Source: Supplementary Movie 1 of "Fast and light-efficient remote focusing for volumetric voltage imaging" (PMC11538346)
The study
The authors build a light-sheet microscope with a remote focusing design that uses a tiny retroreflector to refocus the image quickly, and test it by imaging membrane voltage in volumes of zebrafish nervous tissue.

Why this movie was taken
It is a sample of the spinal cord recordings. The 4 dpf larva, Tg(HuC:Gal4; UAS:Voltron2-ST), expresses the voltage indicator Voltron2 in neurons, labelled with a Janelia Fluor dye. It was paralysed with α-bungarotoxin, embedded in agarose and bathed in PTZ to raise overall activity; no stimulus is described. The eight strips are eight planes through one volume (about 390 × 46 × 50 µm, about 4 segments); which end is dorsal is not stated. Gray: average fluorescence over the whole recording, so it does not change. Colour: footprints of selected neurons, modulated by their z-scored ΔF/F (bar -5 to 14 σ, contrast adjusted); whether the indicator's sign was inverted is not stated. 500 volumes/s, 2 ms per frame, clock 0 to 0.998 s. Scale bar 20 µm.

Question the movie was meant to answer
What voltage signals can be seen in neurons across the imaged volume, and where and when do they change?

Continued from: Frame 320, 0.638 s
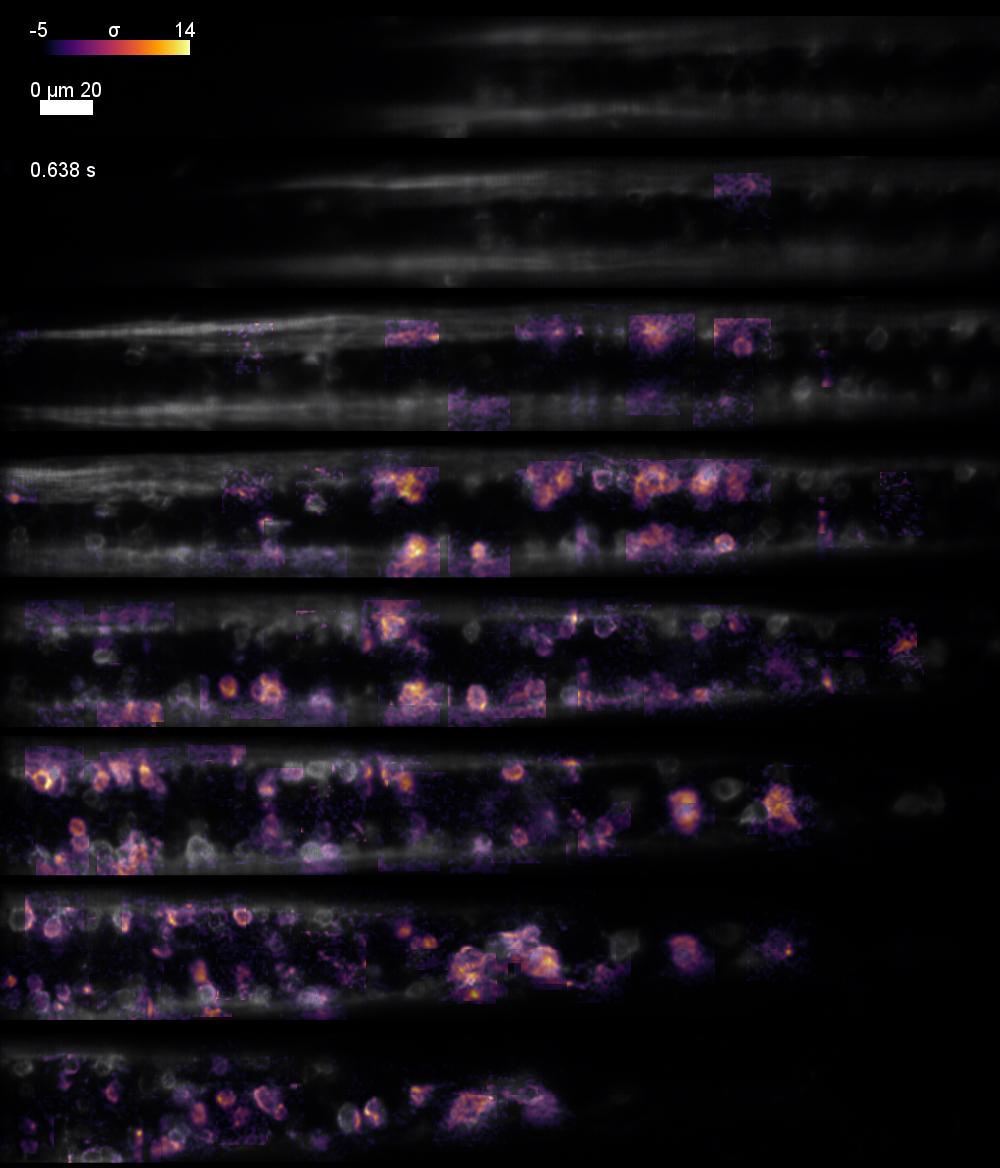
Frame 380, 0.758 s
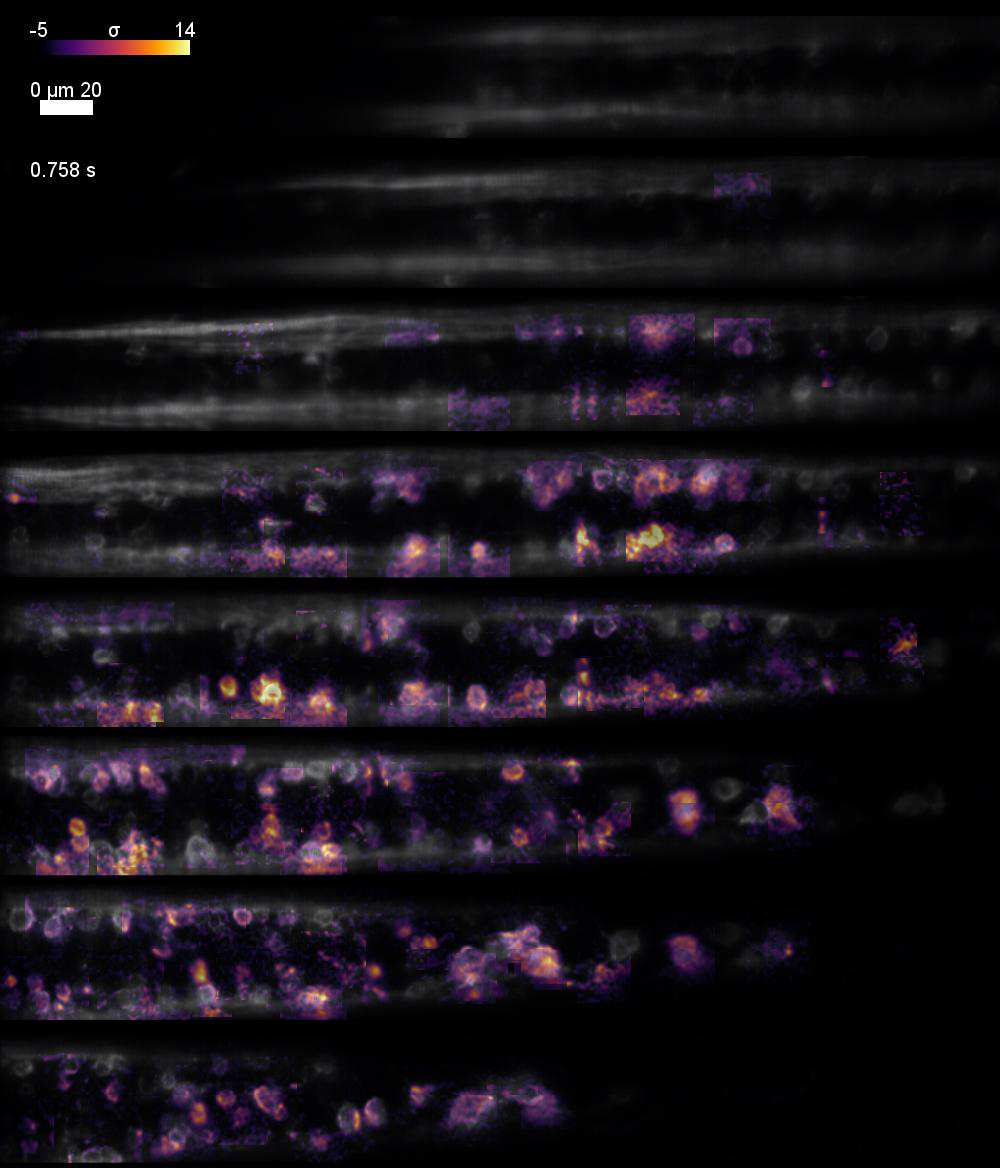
The cord has run through one weak, slow alternation and then produced another broad first-side burst, so excitation rises and falls on top of the alternation. The second side peaks weakly at about 0.654 s, the first at about 0.694 s and the second again at about 0.722 s, still a cycle of roughly 70-80 ms. At 0.678-0.698 s the first side's signal is carried mainly by the sixth-plane cell with brief peaks, a fourth-plane cell and the fifth-plane pair. The pair has faded by 0.718 s, when one second-side sixth-plane cell brightens. Now first-side cells are strongly active along the cord from the third to the seventh plane, including a fourth-plane group that was quiet at 0.738 s. The pair may need less drive, with the others recruited only when excitation is stronger.

Several second-side fourth- to sixth-plane cells are dimmer than at 0.638 s, consistent with crossed inhibition.

The small seventh-plane cell near the large midline cells rises from about 0.655 s, peaks near 0.68 s and falls by about 0.71 s. That is too slow for one spike and resembles its earlier waves near 0.2 s, so it probably has a slow rhythm of its own. The large midline cells show no clear spike.

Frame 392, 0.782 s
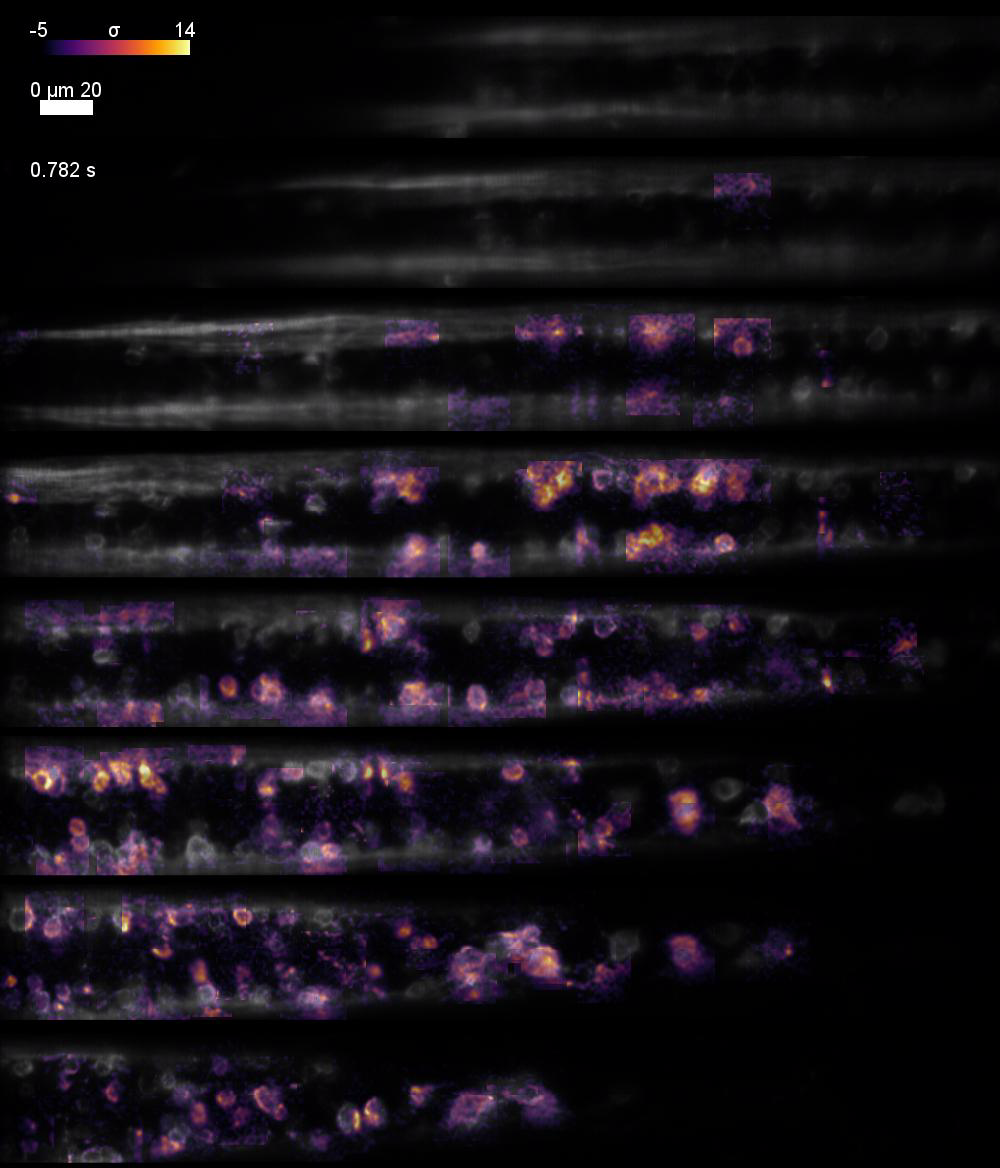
The cord has handed drive from the first side to the second in one full alternation, so the broad burst at 0.758 s was part of a working left-right rhythm. First-side cells peak at about 0.762 s and repolarise from 0.766-0.770 s, and much of the second side depolarises from 0.774 s and is strong by 0.782 s. These half-cycles of about 20 ms or more are longer than the early 14-16 ms, suggesting a slower rhythm, though one handover cannot set the full period.

Second-side recruitment is staggered: a sixth-plane pair midway along the cord rises by about 0.770 s, sixth-plane cells nearer one end by 0.774-0.778 s, and the fourth-plane group mostly after 0.778 s. Because the earliest cells are not at an end, this fits differences in excitability or cell type better than a simple wave.

A first-side fourth-plane cluster stays depolarised through the handover, so crossed inhibition probably does not silence every cell equally. The large midline cells stay steady.

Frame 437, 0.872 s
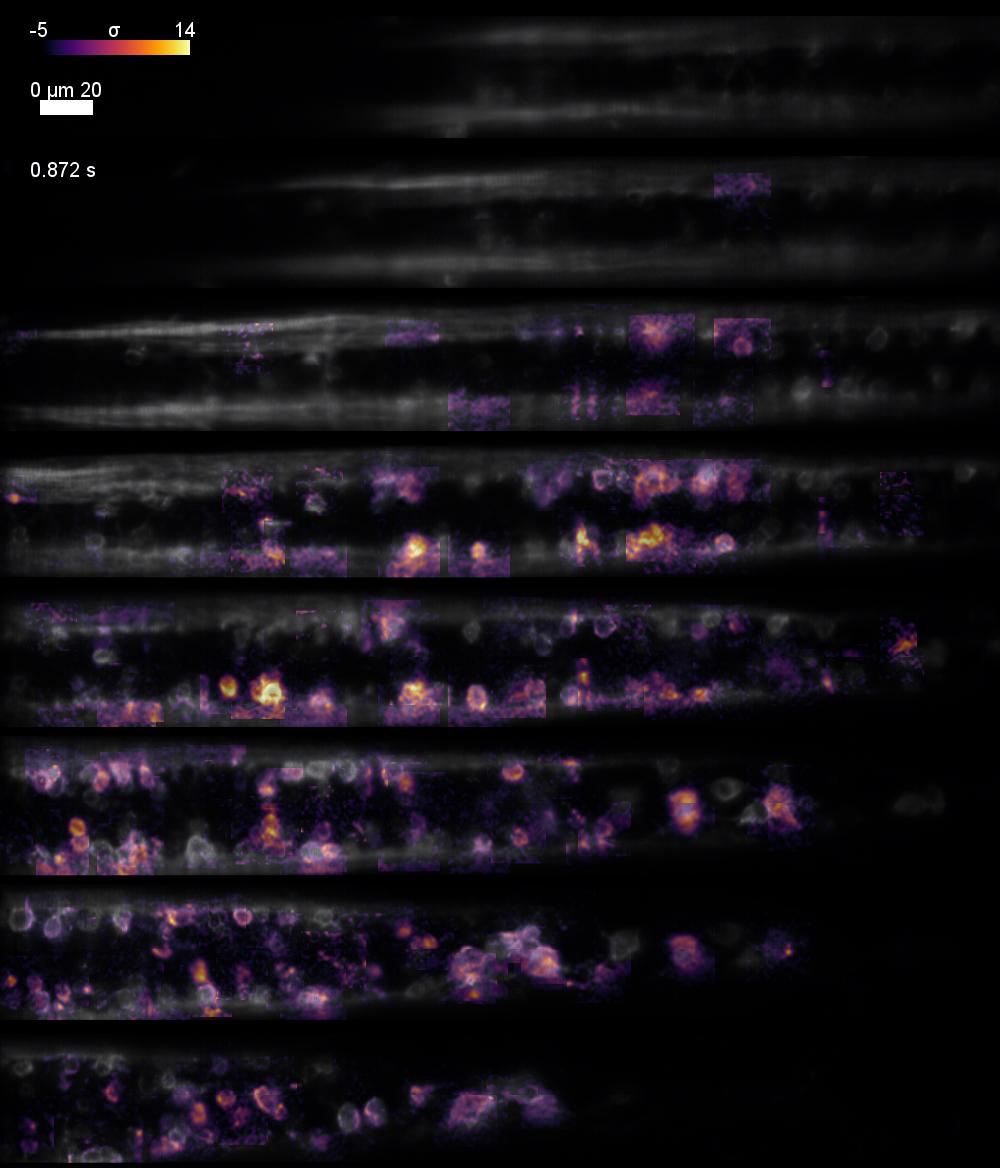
The cord has paused again after the second side's burst, and the first side is now restarting the activity. The second side peaks at about 0.788 s; its sixth-plane cells repolarise by about 0.80 s and its fourth-plane cells by about 0.81 s, with a slow decline afterwards. No broad burst follows on either side until about 0.864 s, only a very small first-side rise near 0.81 s, so the alternation at 0.782 s did not continue. As crossed inhibition wanes, the first side probably does not rebound on its own and needs excitation to build again, perhaps from the brain.

Between 0.860 and 0.872 s, the first side's fourth- and fifth-plane cells depolarise strongly, including the recurring fifth-plane pair, after the sixth-plane cell's brief peaks at about 0.862-0.866 s. Its other sixth- and seventh-plane cells mostly join weakly, so this burst is narrower than at 0.758 s, or still early. The second side's mid-cord fourth-plane group dims, as crossed inhibition predicts.

One second-side sixth-plane cell brightens smoothly around 0.828 s without its neighbours, over about 20 ms. It was also bright at about 0.27, 0.436 and 0.718 s, so it probably follows a slower input of its own. The large midline cells show no clear spike.

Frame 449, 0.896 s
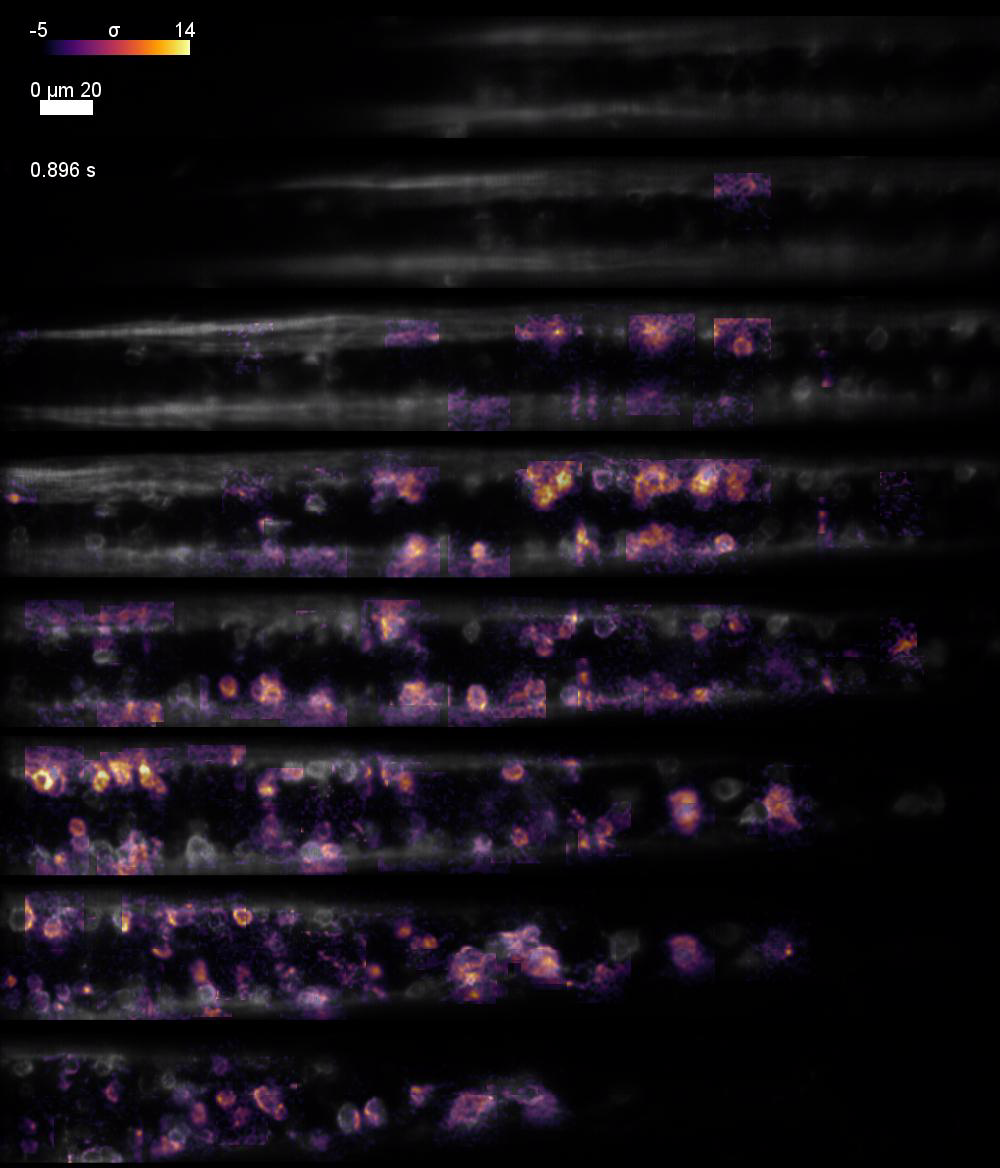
The cord has again answered a first-side burst with a second-side burst, so the restart has produced a full alternation. The first-side burst was still developing at 0.872 s: a third-plane patch and sixth-plane cells near one end strengthen by about 0.876 s, although the seventh plane joins little. The first side peaks until about 0.882 s, then repolarises gradually.

On the second side, sixth-plane cells near that same end begin rising at about 0.888 s and are strong by 0.896 s, joined by nearby seventh-plane cells. The mid-cord fourth-plane group rises most steeply after 0.892 s, and its cells furthest along are last, at about 0.897 s. This order resembles the earlier handovers at 0.114, 0.144 and 0.782 s, so it is reproducible on this side. Within the fifth plane the lead is only about 1 ms, so cell type as well as a travelling wave may contribute. Mid-cord sixth-plane cells barely change, so recruitment varies between bursts.

The roughly 20 ms between strong phases matches the slower handover at 0.782 s, probably as crossed inhibition wanes while excitation builds. The large midline cells stay steady.

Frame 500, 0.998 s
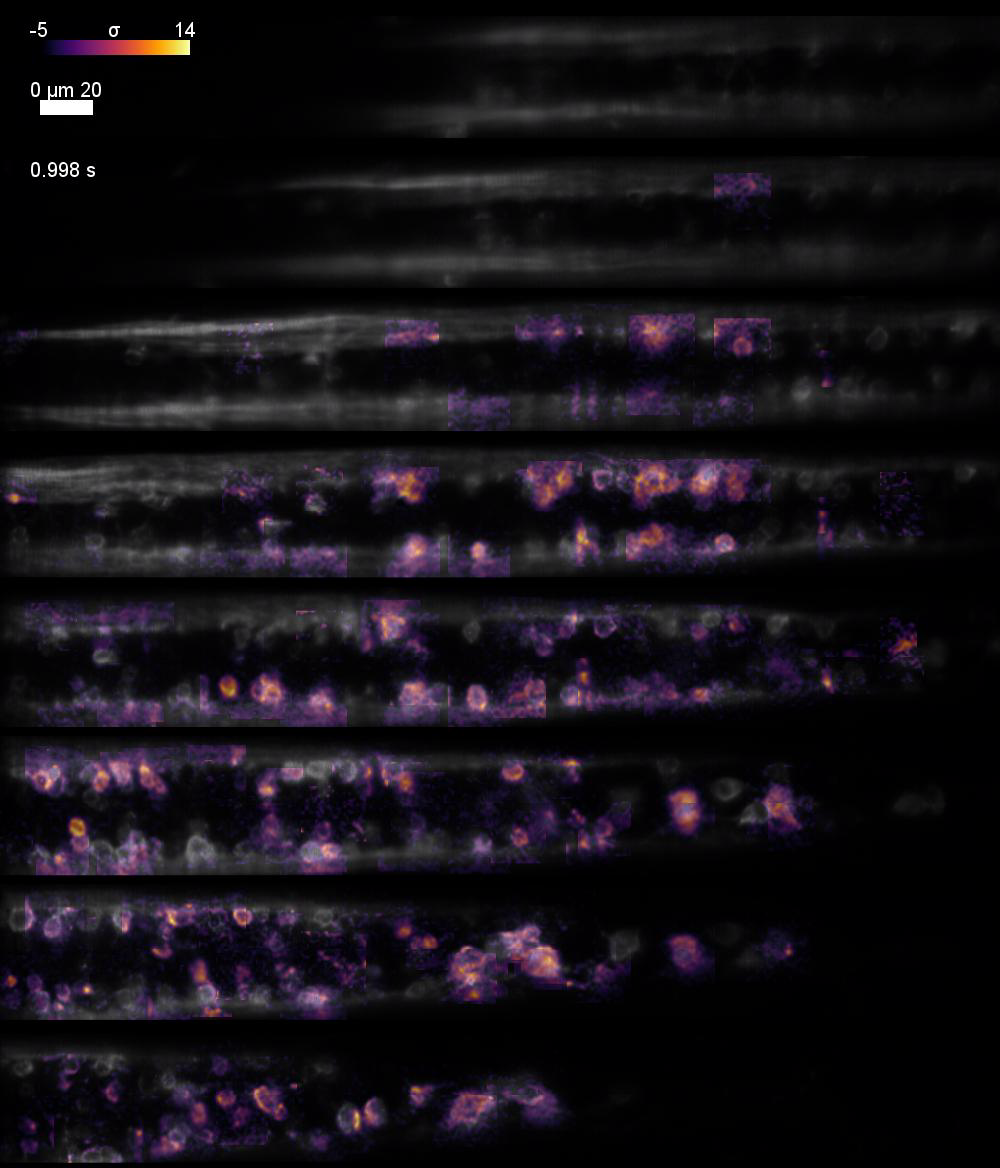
The cord ends the recording in a weak, patchy phase, so the full alternation at 0.896 s did not grow into regular swimming. The second side peaks at about 0.902 s and has largely repolarised by 0.930 s. A few first-side fifth- and sixth-plane cells near one end then rise slightly around 0.948 s, while the fifth-plane pair that usually carries weak bursts stays almost flat. The second side's mid-cord fourth-plane group strengthens weakly by 0.980 s, about 78 ms after its last peak, close to the slow cycle. Alternation may persist at low strength, but excitation is too low for a broad burst.

The small seventh-plane cell near the large midline cells climbs from about 0.91 s, peaks near 0.934-0.950 s and falls by 0.975 s. This is another of its slow waves, like those near 0.2 and 0.68 s, outside the shared drive and too long for one spike.

The first-side sixth-plane cell that leads the slow bursts begins to strengthen at about 0.994 s, and a fourth-plane cell on that side is also raised. This could be the start of another first-side burst, but the recording stops. The large midline cells show no clear spike.

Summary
The spinal cord generates swim-like activity without movement: excitation depolarises neurons on one side together, while crossed inhibition, probably glycinergic and largely spared by PTZ, holds back the other. The muscle is silenced, so this is fictive swimming by inference, without a nerve recording. After a mixed start, the first side peaked at 0.032 s and the second at 0.054 s. Alternation then ran at roughly 30 Hz until about 0.17 s. Between about 0.17 and 0.23 s the rhythm slowed by half, and it continued to about 0.55 s as weaker alternation with a cycle of about 65-75 ms. After a lull, broad first-side bursts at about 0.614, 0.764 and 0.880 s were each followed by second-side depolarisation, weak at 0.654 s but strong at 0.788 and 0.902 s. Weak slow alternation filled the time between the first two bursts, and the recording ended weakly. Three large midline cells fired four probable spikes, at 0.132, 0.372, 0.412 and 0.502 s, with no fixed place in the swim cycle.

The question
The movie answers this well for shared signals. It shows fast voltage signals in many neurons, alternating between sides mainly across the third to seventh planes; the first planes contribute little. The two sides are opposed through both the fast and the slow rhythm. On the second side, cells near one end of the imaged cord tend to rise 1-3 ms before those further along, repeatedly and also within one plane, which fits a wave along the cord but could reflect cell type; the first side shows no clear order. Spikes stand out in the large midline cells and probably in one first-side sixth-plane cell, but in most cells they cannot be separated from subthreshold waves. A few cells carry slow waves of their own, such as the small seventh-plane cell near 0.2, 0.68 and 0.94 s. The movie does not identify cell types. That brighter means depolarised is inferred, but the abrupt upward spikes with slower decay support it.

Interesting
First, the slowing changed which cells took part. A first-side fifth-plane pair and a few other cells swung about 1.6-2.7 times as much in the slow rhythm as in the fast cycles after the opening burst, while many neighbours fell to about half or less and returned in the broad bursts. A first-side sixth-plane cell gave runs of brief peaks in most slow cycles, roughly 10 ms before its side peaked, and was nearly silent in those fast cycles. This resembles the fast and slow V2a groups of other larval work (PMC11407768). Confidence in the pattern is good, in the identity low; V2a and motor neuron markers with patch clamp would test it.

Second, one large seventh-plane midline cell fired at both 0.132 and 0.412 s, a neighbour at 0.502 s and another cell at 0.372 s. The first came during a first-side burst and the second at a handover, so swim-locked input is not supported by these four. They may be Rohon-Beard neurons. Sensory markers, skin touch and spike timing over many episodes would test it.

Third, the three broad bursts after weak phases all began on the first side, as did the opening burst. Descending drive or excitability may be biased. Confidence is low with four events; longer recordings in several larvae, with brainstem imaging or lesions, would test it.

